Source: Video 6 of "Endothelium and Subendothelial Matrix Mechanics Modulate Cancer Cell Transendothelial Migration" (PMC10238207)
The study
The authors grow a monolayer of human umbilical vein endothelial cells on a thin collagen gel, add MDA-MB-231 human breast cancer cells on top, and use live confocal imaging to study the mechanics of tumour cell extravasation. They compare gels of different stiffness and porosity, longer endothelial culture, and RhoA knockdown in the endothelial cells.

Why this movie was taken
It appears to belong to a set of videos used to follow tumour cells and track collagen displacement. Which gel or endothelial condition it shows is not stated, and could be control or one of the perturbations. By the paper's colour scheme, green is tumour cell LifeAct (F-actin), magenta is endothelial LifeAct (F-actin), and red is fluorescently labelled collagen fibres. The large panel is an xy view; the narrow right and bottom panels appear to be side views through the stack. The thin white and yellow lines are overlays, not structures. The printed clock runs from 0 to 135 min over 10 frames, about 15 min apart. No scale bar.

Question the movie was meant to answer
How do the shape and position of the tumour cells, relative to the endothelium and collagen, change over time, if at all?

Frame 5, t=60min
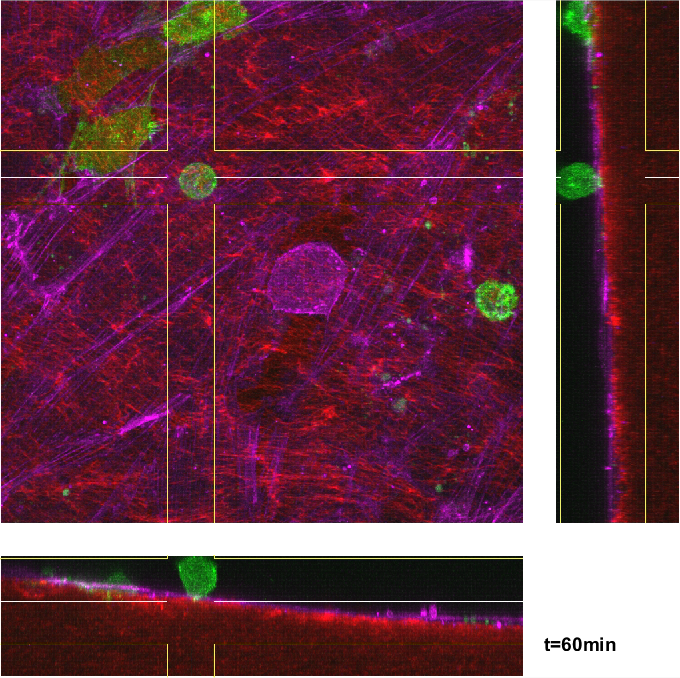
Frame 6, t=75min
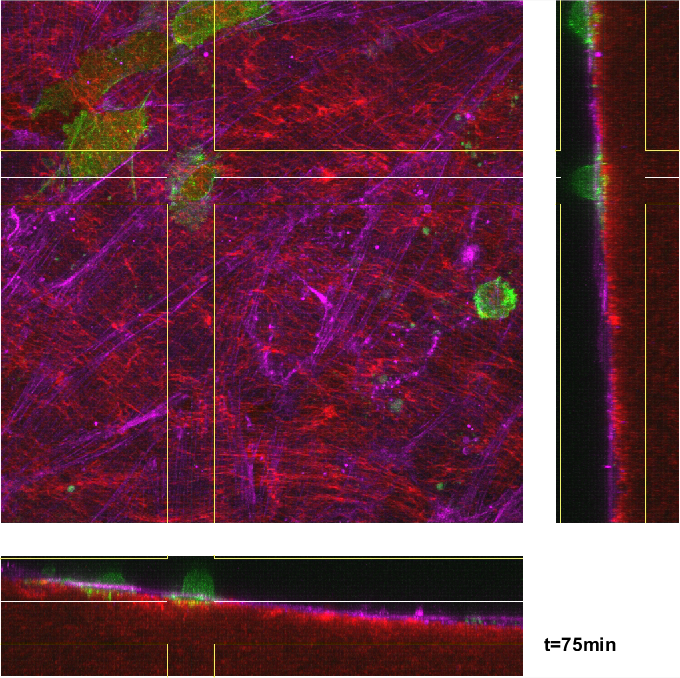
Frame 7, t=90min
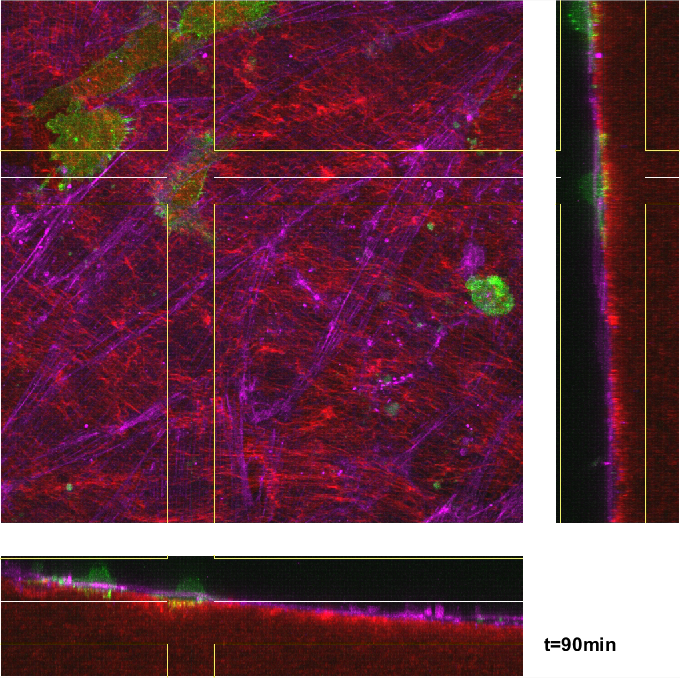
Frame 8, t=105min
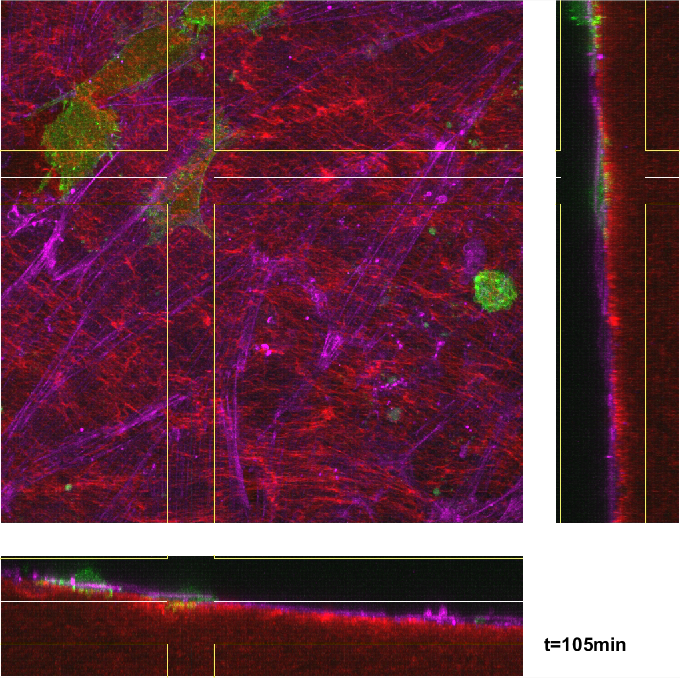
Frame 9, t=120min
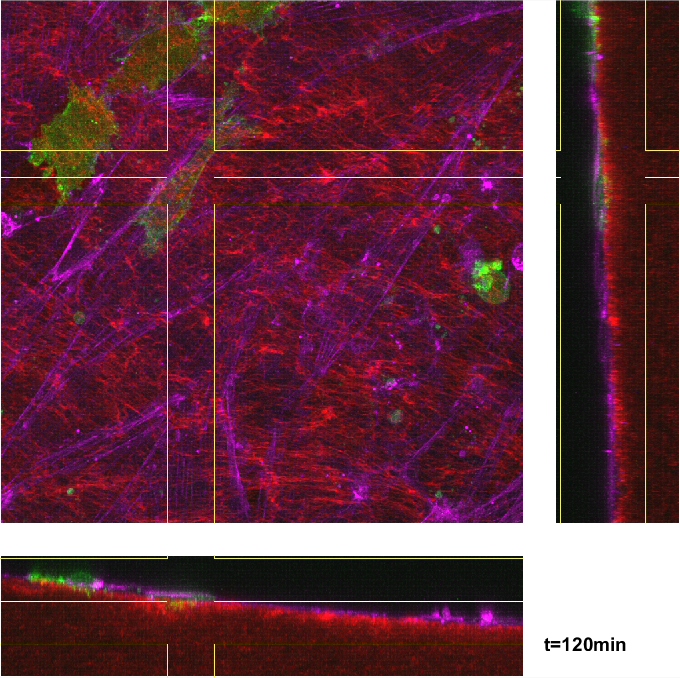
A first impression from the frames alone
A tumour cell slips under the endothelium through a hole much smaller than its spread area, and the layer reseals over it. Seen: no hole at 60 min. At 75 min a small oval hole lies under the dome, with a tumour LifeAct skirt already beyond it and overlapped by endothelial fibres. The hole does not grow while the skirt lengthens at 90 min. The dome collapses by 105 min and the hole is closed by 120 min. At 135 min endothelial actin is continuous over the cell and lifted off the collagen. Established: MDA-MB-231 cells have been reported to incorporate into HUVEC monolayers by displacing endothelial cells. Inference: the bulk of the cell was fed through a fixed small opening, as in leukocyte-like diapedesis, with an endothelial ring or closure response limiting hole size. LifeAct alone cannot tell a junctional route from one through a cell body.

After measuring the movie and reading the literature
Cancer cell slips under vessel lining; hole shrinks
One rounded breast cancer cell spreads mostly beneath a layer of blood-vessel cells through a hole much smaller than its final spread area, and the hole shrinks almost shut within an hour, as the paper's own Supplementary Figure S15 already shows for another cell.

What cannot be tested comes first: this movie has no membrane, junction, nuclear or myosin label, no raw z-stack, and 15 min between frames. The claim rests on one cell.

At 60 min that tumour cell is a sphere standing on intact endothelium. At 75 min the endothelial-actin channel contains a sharp oval hole beneath the remaining dome, and the cell has already spread a thin skirt beyond its edge. Hole area is 677, 465, 471, 181 and 114 px from 75 to 135 min while the footprint grows from 3758 to 5828 px, so the hole falls from about 18% to 2% of it (second mask). Over the middle of the cell the endothelium-to-collagen distance grows from 7 to 15 px, against 10 to 8 in a control strip. At one end (y 205-215) it falls from 8 to 5 and green lies level with, or slightly above, the endothelium, so passage beneath is shown for part of the cell only (side views).

The first reading needs three corrections. The hole is not fixed; it is widest when first seen, then shrinks. It is small against the spread cell but over half the rounded cell's area. At 120 min a slit remains, and at 135 min the residue sits in the low tail of ordinary dim endothelium, so full closure is unproven.

Across six tumour cells examined in five movies, three show a shrinking or vanishing hole, two of them with tracking caveats; two keep an open hole and one shows none. Neighbouring tumour cells in this field share a wide dark region that never closes. Resealing is therefore not general.

The best explanation is ordinary transendothelial migration. The paper already shows it: Figure S15 follows another cell, with CD31 and nuclear stain, from round cell through a small gap within a spread cell to closure, and its caption says so. Figure S20a shows the very cell of this movie, labelled as endothelial RhoA knockdown. A RhoA-driven ring setting hole size is thus hard to invoke; none is seen by eye, and RhoA depletion enlarges leukocyte pores and impairs their closure. Actin bundles moving aside and returning as these cells pass under HUVEC has also been filmed, while another study reports incorporation without passage beneath.

What is left is a weak lead: narrowing despite RhoA knockdown, in one cell, with no local knockdown measure or matched control. Route and closing mechanism remain untested.

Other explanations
Not mutually exclusive with the main explanation.
(1) Pore held to size by an endothelial actomyosin ring: about 7%. For: oval hole, equal area at 90 and 105 min, later narrowing. Against: overall six-fold shrinkage, no ring by eye, RhoA-depleted endothelium; RhoA depletion enlarges leukocyte pores and impairs closure. Residual RhoA not excluded.
(2) Transcellular pore: about 10%. For: fibres run along both sides. Against: CD31 in S15 reads as a junctional gap, but in another cell. PMC3933692 reports both routes. Untestable here.
(3) Thin, actin-poor but intact endothelium: about 10%. Against: blue of 10-13 is below the 1st percentile of control-window minima (15-16) at 75-105 min. LifeAct alone cannot exclude it.
(4) Part of the tumour sheet lies on or within the endothelium: about 15%. For: yz at y 205-215 and the narrow separation at x 182-212. Against: middle yz and left xz profiles and side views. Whole sheet on top: under 5%.
(5) Shading, focus or bleaching: under 3%; the 60 min dome casts no hole.
(6) Spontaneous endothelial gap: about 10%. For: gaps of roughly 1400-2800 px open elsewhere at 45-60 min and are gone or smaller later. Against: cell-matched, absent at 60 min.

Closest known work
Nearest: PMC10238207 (source, opened), Fig S15: same gap-then-closure sequence over one spread MDA-MB-231 cell in HUVEC, with CD31 at 30 min intervals. Left as new: only the area numbers, and that the hole narrows in a RhoA-knockdown endothelium (1 cell).
PMC3933692 (opened, passages): MDA-MB-231 through HUVEC by both routes; in paracellular passage an actin bundle is displaced and returns, and the cell moves beneath the layer. Different label (GFP-RLC) and substrate.
PMC4183660 (opened, passages): MDA-MB-231 incorporate by displacing HUVEC and do not go beneath them; a small VE-cadherin hole grows huge. Differs from this cell; the neighbours here in wide dark regions look more like it.
PMC4737874 (opened, passages): endothelial RhoA confines and closes leukocyte pores; depletion enlarges them and impairs closure. Different migrating cell.
PMC4266671, PMC6497229: search results only, not opened.

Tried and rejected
Threshold 35 for holes: many dim patches pass across the field, so thresholds 25-30 were used and late values compared with control windows. xz profiles at x 240 and beyond: the overlay line sits on the peak. First cell-area pass was broken up by overlay lines, replaced by inpainting. Ring intensity was not measured; absence of a ring is by eye. Hole/footprint was not measured for the neighbouring cells. No micrometre conversion is used. Cell masks in Videos 4 and 5 may include neighbours or overlay pixels.

